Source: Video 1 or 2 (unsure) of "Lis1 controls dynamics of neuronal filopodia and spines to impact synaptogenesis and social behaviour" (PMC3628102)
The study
The authors ask what the gene Lis1 does in mouse neurons that have finished migrating, comparing normal (Lis1+/+) animals with animals lacking one copy (Lis1+/-). They study dendritic filopodia and spines, synapse formation and social behaviour.

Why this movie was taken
It is part of the live imaging of immature hippocampal neurons, dissociated at birth (P0-P1) and kept 2 days in culture. Neurons carry myristoyl-Venus, a yellow fluorescent protein suited to showing filopodia; here it appears white on black. Imaging was by spinning-disc confocal with a 63X objective at 37°C. The methods give one image every 2 min for 20 min, but this file has about 21 distinct images, so its true timing is unsure. There is one panel, with no label, clock or scale bar. Genotype is unsure: Video 1 covers Lis1+/+ and Lis1+/- neurons; Video 2 covers a Lis1+/- neuron before and after 1 h in Rho kinase (ROCK) inhibitors.

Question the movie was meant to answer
How much, and in what way, do the filopodia along the neuron change over the recording?

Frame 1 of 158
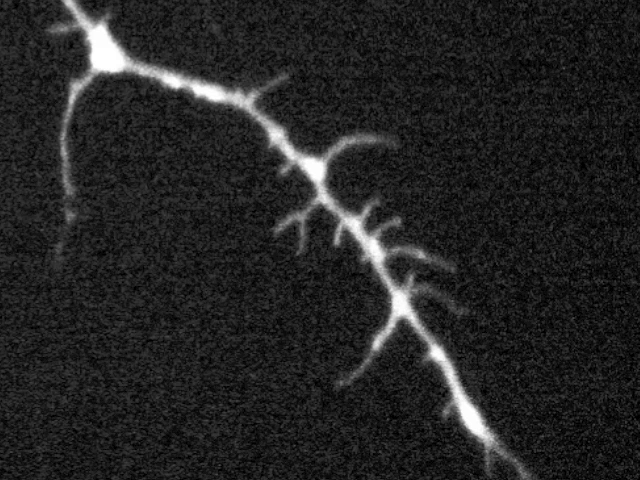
A young hippocampal neuron is building its arbor here, and a neurite shaft carries a dozen or more fine side processes that sample the surroundings. Myristoyl-Venus is anchored in the membrane, so it outlines even thin filopodia but does not show the cytoskeleton inside. In neurons generally, a filopodium holds bundled actin: polymerisation at the tip extends it, while retrograde flow and myosin II contraction, promoted by RhoA and ROCK, pull it back. Most are short-lived; some are invaded by microtubules and become branches, and in older dendrites some help start synapses and spines. Lis1 regulates dynein, and its loss also disturbs Rho-family GTPase balance, so the experiment asks whether halving Lis1 changes this turnover.

At the start the shaft is already richly decorated. Several filopodia arise at or beside membrane-rich swellings, which may be sites where cytoskeleton and membrane cargo collect. The processes range from short stubs to long curved ones, and one is forked. The thicker, tapering process on the lower side of the shaft is probably a young branch, as is the long one descending from the large junction at the proximal-looking end, which could be a small soma. One frame cannot show which are growing, retracting or stable, nor reveal genotype.

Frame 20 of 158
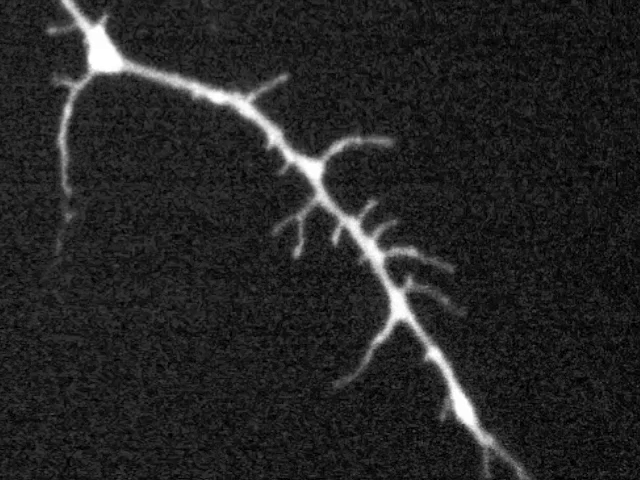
The neuron keeps almost its whole set of filopodia over this interval, changing it mainly by one addition. A short process now projects from the descending branch just below the large junction, where there was only a slight bump, so local actin assembly has probably pushed out the membrane there. The forked process, the long curved one and most of the short ones hold nearly the same length. That need not mean their actin is idle, since tip polymerisation may be balancing retrograde flow.

One arm of the forked filopodium has gained a small, membrane-rich bulb at its tip. This could be membrane gathering there or a tip folding or pausing; it is too early to call it a spine head or growth cone. Along the shaft near the junction, and in the lower side branch, swellings have flattened or become less distinct, suggesting that some are mobile membrane or cargo rather than fixed sites of filopodium formation.

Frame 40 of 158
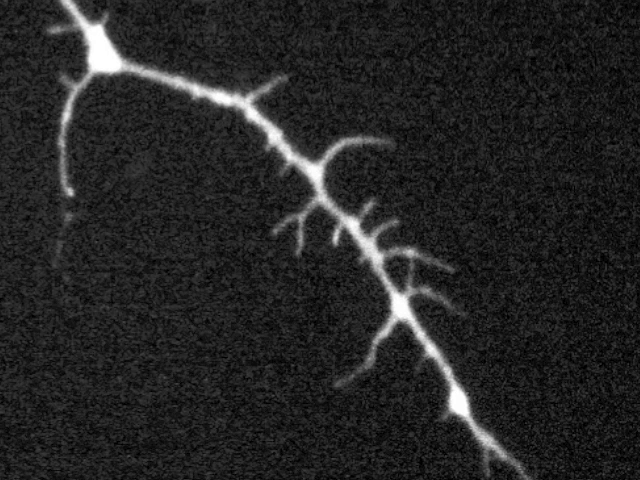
The neuron is remodelling individual filopodia while keeping their overall number nearly constant. The clearest growth is at the swelling where the lower side branch leaves the shaft: a stub beside the base of a filopodium has lengthened into a thin process reaching the neighbouring filopodium. Net actin assembly at its tip probably drove this. The two look bridged, but they may only cross or touch; a membrane label cannot show adhesion or fusion.

Elsewhere the neuron withdraws membrane. The small process beside the distal swelling has shortened, and the one below the large junction has shortened and swung to a new angle. The forked filopodium has lost its tip bulb while keeping its length, so that bulb was transient, not an early spine head.

The distal swelling has become more compact and the smaller one above it has flattened, leaving a faint side process, which supports mobile membrane or cargo. The lower branch has kinked with its tip nearly fixed, perhaps because the tip adheres while the shaft bends.

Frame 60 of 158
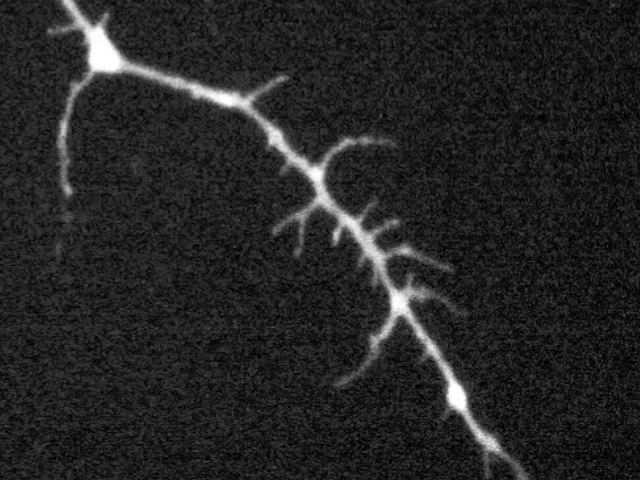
The neuron is now withdrawing one exploratory filopodium while starting others, so turnover again exceeds the change in total number. The thin process that had seemed to bridge to its neighbour has shrunk to a stub, while the neighbour kept its position and length. Any contact was therefore brief, which argues against fusion or firm adhesion. Retrograde actin flow has probably outpaced tip assembly, with myosin II a possible contributor. Membrane has broadened at the base of the adjoining filopodium, perhaps taken up from the retracting process or spread by a small branched-actin protrusion.

On the opposite side of the shaft, two short processes now project where there was little more than a bump, probably new actin-driven protrusions. The process below the large junction has almost disappeared, completing its earlier withdrawal. The lower branch has smoothed its kink and gained a small bump nearer the shaft. The long curved and forked filopodia persist, so stable and short-lived filopodia coexist along the same neurite.

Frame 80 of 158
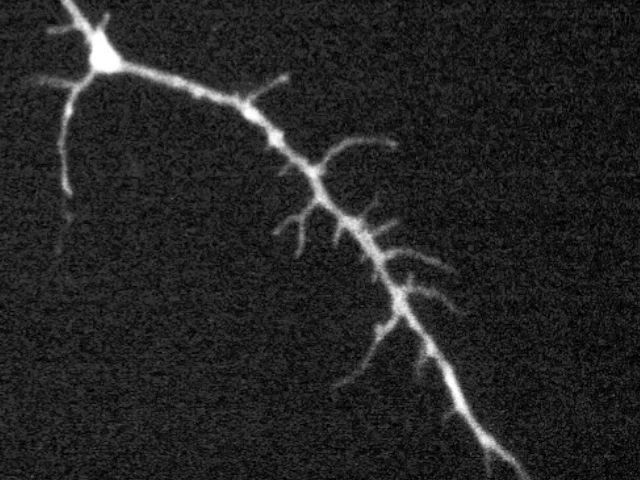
The neuron is restarting protrusion at a site it had nearly cleared: a thin filopodium now extends sideways from the bend in the descending branch below the large junction, more than twice as long as the earlier process there. That spot may have kept an actin patch or membrane-bound regulators that allow rapid re-nucleation; in older cultured dendrites, actin patches usually precede exploratory filopodia (PMC4381785). The earlier withdrawal would then be a pause rather than loss of the site, though a process swinging up into the focal plane is also possible.

Membrane has also shifted within the shaft. The compact distal swelling has spread into an elongated stretch, while a new swelling proximal to it carries a short filopodium where there was only a faint stub. The thickening near the upper side process has passed from just proximal to just distal of its base, an apparent outward shift. These changes strengthen the case for mobile membrane or cargo, perhaps motor-driven, although a thickening fading here and rising there would look the same. The upper side process and the long curved filopodium now end in small membrane-rich bulbs without lengthening. The broadened filopodium base has narrowed, so that spread was transient. The two recent protrusions on the opposite side have shrunk toward stubs, while the forked and long curved filopodia persist.

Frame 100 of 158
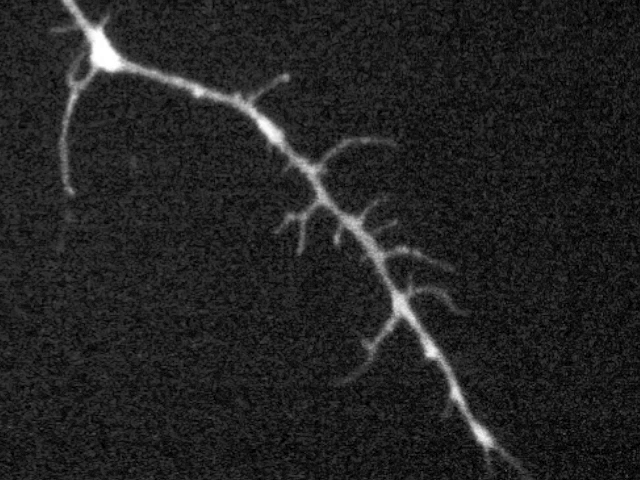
The neuron is bending and redistributing what it has more than adding to it. The sideways filopodium below the large junction is replaced by a thin loop arching from the same bend back toward the junction. Most simply, that filopodium swung and curled, perhaps with its tip caught on the cell body or shaft, though retraction plus a new curved outgrowth would look the same. Either way, the restarted site remains active.

Membrane has shifted again: the two swellings beside the upper side process have merged into one elongated bulge, and the distal elongated stretch has thinned as a swelling further along has enlarged, consistent with distal transport. On the lower branch, the small bump now lies farther from the shaft as a side spur, so it probably travelled outward, though a new protrusion could have replaced it.

The short filopodium on the swelling proximal to that stretch has withdrawn, as has a nearby shaft stub. The forked filopodium has kinked in one arm and a distal one has arched more, yet both persist, so stable length does not mean rigidity.

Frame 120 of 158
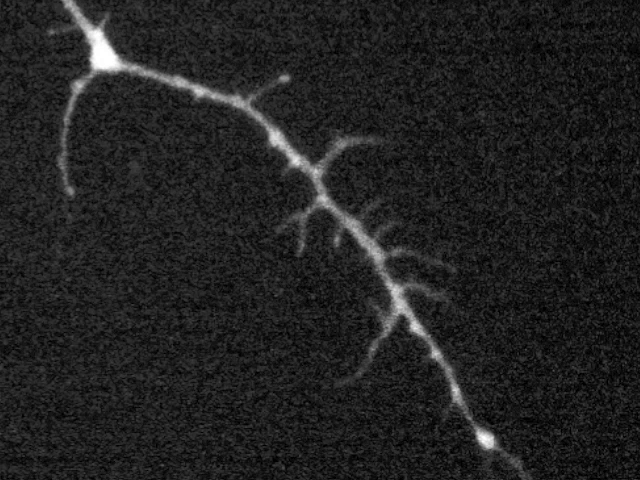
The neuron is now pulling in or collapsing some fine processes, with little clear new growth. The thin loop below the large junction has gone, leaving a small bump at the bend, so this site has withdrawn again after its restart. The stub at the base of the arched distal filopodium has also disappeared, consistent with retrograde actin flow outpacing tip assembly. The arched filopodium itself looks straighter and shorter, but a faint trace remains near its earlier tip, so its outer part may have thinned or left focus rather than withdrawn. Several other filopodia are fainter at nearly unchanged length while the whole neuron has dimmed, as bleaching or defocus would do, so I would not count them as retracting.

The elongated bulge beyond the upper side process has broken into two smaller swellings farther along the shaft, and membrane has rounded into a compact, brighter swelling near the distal end. The swellings therefore split as well as merge, as mobile membrane or cargo would.

The lower branch's spur now sits nearer the shaft, opposite to its earlier outward shift. It may have slid back, but replacement by a new protrusion is equally possible, so my earlier reading of outward travel is less secure.

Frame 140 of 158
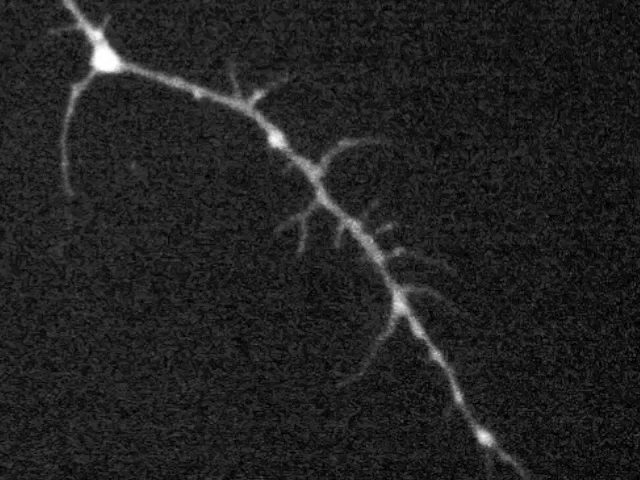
The neuron has resumed exploration near the upper side process: a thin new filopodium now rises from the shaft just proximal to its base, probably through local actin assembly, though a process swinging into focus could look similar. The older process has lost its tip bulb and gained a thick, membrane-rich base while its faint tip still reaches about as far. Membrane may have moved back along it, or the bulb may have dispersed while shaft membrane entered the base. The bulb outlasted the one seen early on the forked filopodium, yet it too was not a lasting spine head.

Beyond this process, one of the two swellings has become compact and brighter while its distal neighbour has flattened, so membrane or cargo has probably regrouped. Membrane is also slightly more concentrated where the lower branch leaves the shaft, whereas the large distal swelling has weakened only about as much as the whole neuron has dimmed. Two filopodia just proximal to that branch show bright beads with dim necks; in so dim an image these need not be spine heads. The lower branch has thinned and lost its spur but kept its length, which favours a transient protrusion over a growing side branch. The forked and long curved filopodia still persist.

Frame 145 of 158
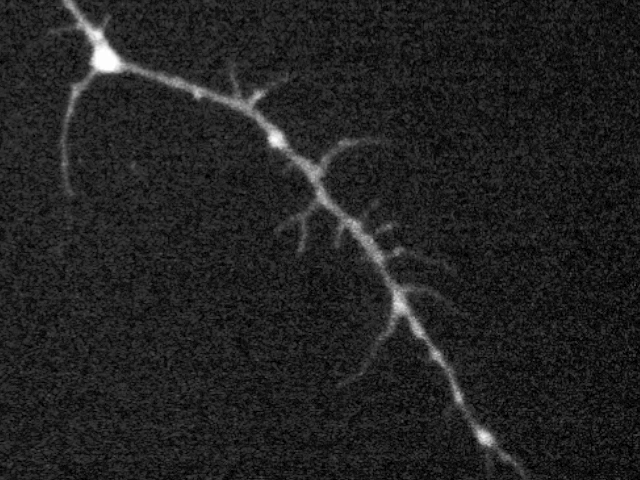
The neuron shows no measurable remodelling over this interval: the new filopodium beside the upper side process, the forked and long curved filopodia, and the shaft swellings all keep their length, shape and position. This stretch is a single time point held on screen, so it is not evidence that actin assembly or membrane transport has paused, or that these filopodia have become stable.

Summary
A young hippocampal neuron samples its surroundings with filopodia, probably through tip actin assembly working against retrograde flow and myosin II pulling. Myristoyl-Venus reports only the membrane, so these forces are inferred. The file holds eight distinct images, each on screen for about 20 frames. At the methods' one per 2 min they would span about 14 min, but true timing is unsure, and events between images are hidden.

The neuron kept most of its filopodia and turned over a minority. The forked and long curved ones persisted from frame 1 to 145. A thin process reached a neighbouring filopodium by frame 40 and was a stub by frame 60. A site below the large junction protruded by frame 20, nearly cleared by 60, sent out a longer filopodium by 80, looped by 100 and withdrew by 120. A tip bulb on the upper side process lasted from 80 to 120 and had gone by 140, when a new filopodium rose beside it. Meanwhile shaft swellings shifted, merged and split, as mobile membrane or cargo would. No filopodium visibly became a branch or spine.

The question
The movie partly answers it. The filopodia change moderately and locally: most keep their position and roughly their length, while a few extend, retract, swing or curl, so total number changes little. Frames 1, 40 and 60 show growth and loss of the bridging process; frames 60 to 120 show regrowth and withdrawal below the junction; frame 140 shows a late addition. Apparent stability can hide balanced assembly and flow. The neuron's total signal fell to about 43% by frame 140, probably by bleaching or defocus, so late losses are less secure. Without a scale bar or certain timing, rates cannot be given. One panel without genotype or treatment label cannot show an effect of Lis1 or ROCK. Two other files of the paper show one neuron twice, as a before-and-after ROCK pair would, so this different neuron probably belongs to Video 1.

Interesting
First, the bend below the large junction protruded, withdrew and protruded again (frames 20 to 120), suggesting a retained actin patch or membrane-bound regulators. I am moderately sure the site was reused, though focus shifts could contribute. Co-imaging LifeAct with Arp2/3 or a formin, in z-stacks, would test whether they remain between protrusions.

Second, shaft swellings seem to move both ways. A thickening near the upper side process shifted outward from frame 60 to 100, while the distal swelling lay closer to the junction at 40 and 60 than at 1, spread by 80, and a compact one lay farther out by 120. This could be bidirectional membrane or cargo traffic, relevant because Lis1 regulates dynein. For the outward shift, an actin wave is an alternative: in young hippocampal neurons such waves travel from the cell body toward neurite tips and widen the shaft (PMC4805541), but they look like growth cones and this thickening does not clearly do so. I am sure the swellings changed, but unsure they are the same objects. Faster imaging with F-actin, vesicle and microtubule markers, plus dynein inhibition, would test it.

Third, the descending process was already dim short of its far end at frame 1, the gap was deeper by frame 20, and its far segment was barely detectable by 120. It may be thinning into a strand or retracting; confidence is low, since defocus or bleaching fits too. Z-stacks with a cytosolic marker would decide.

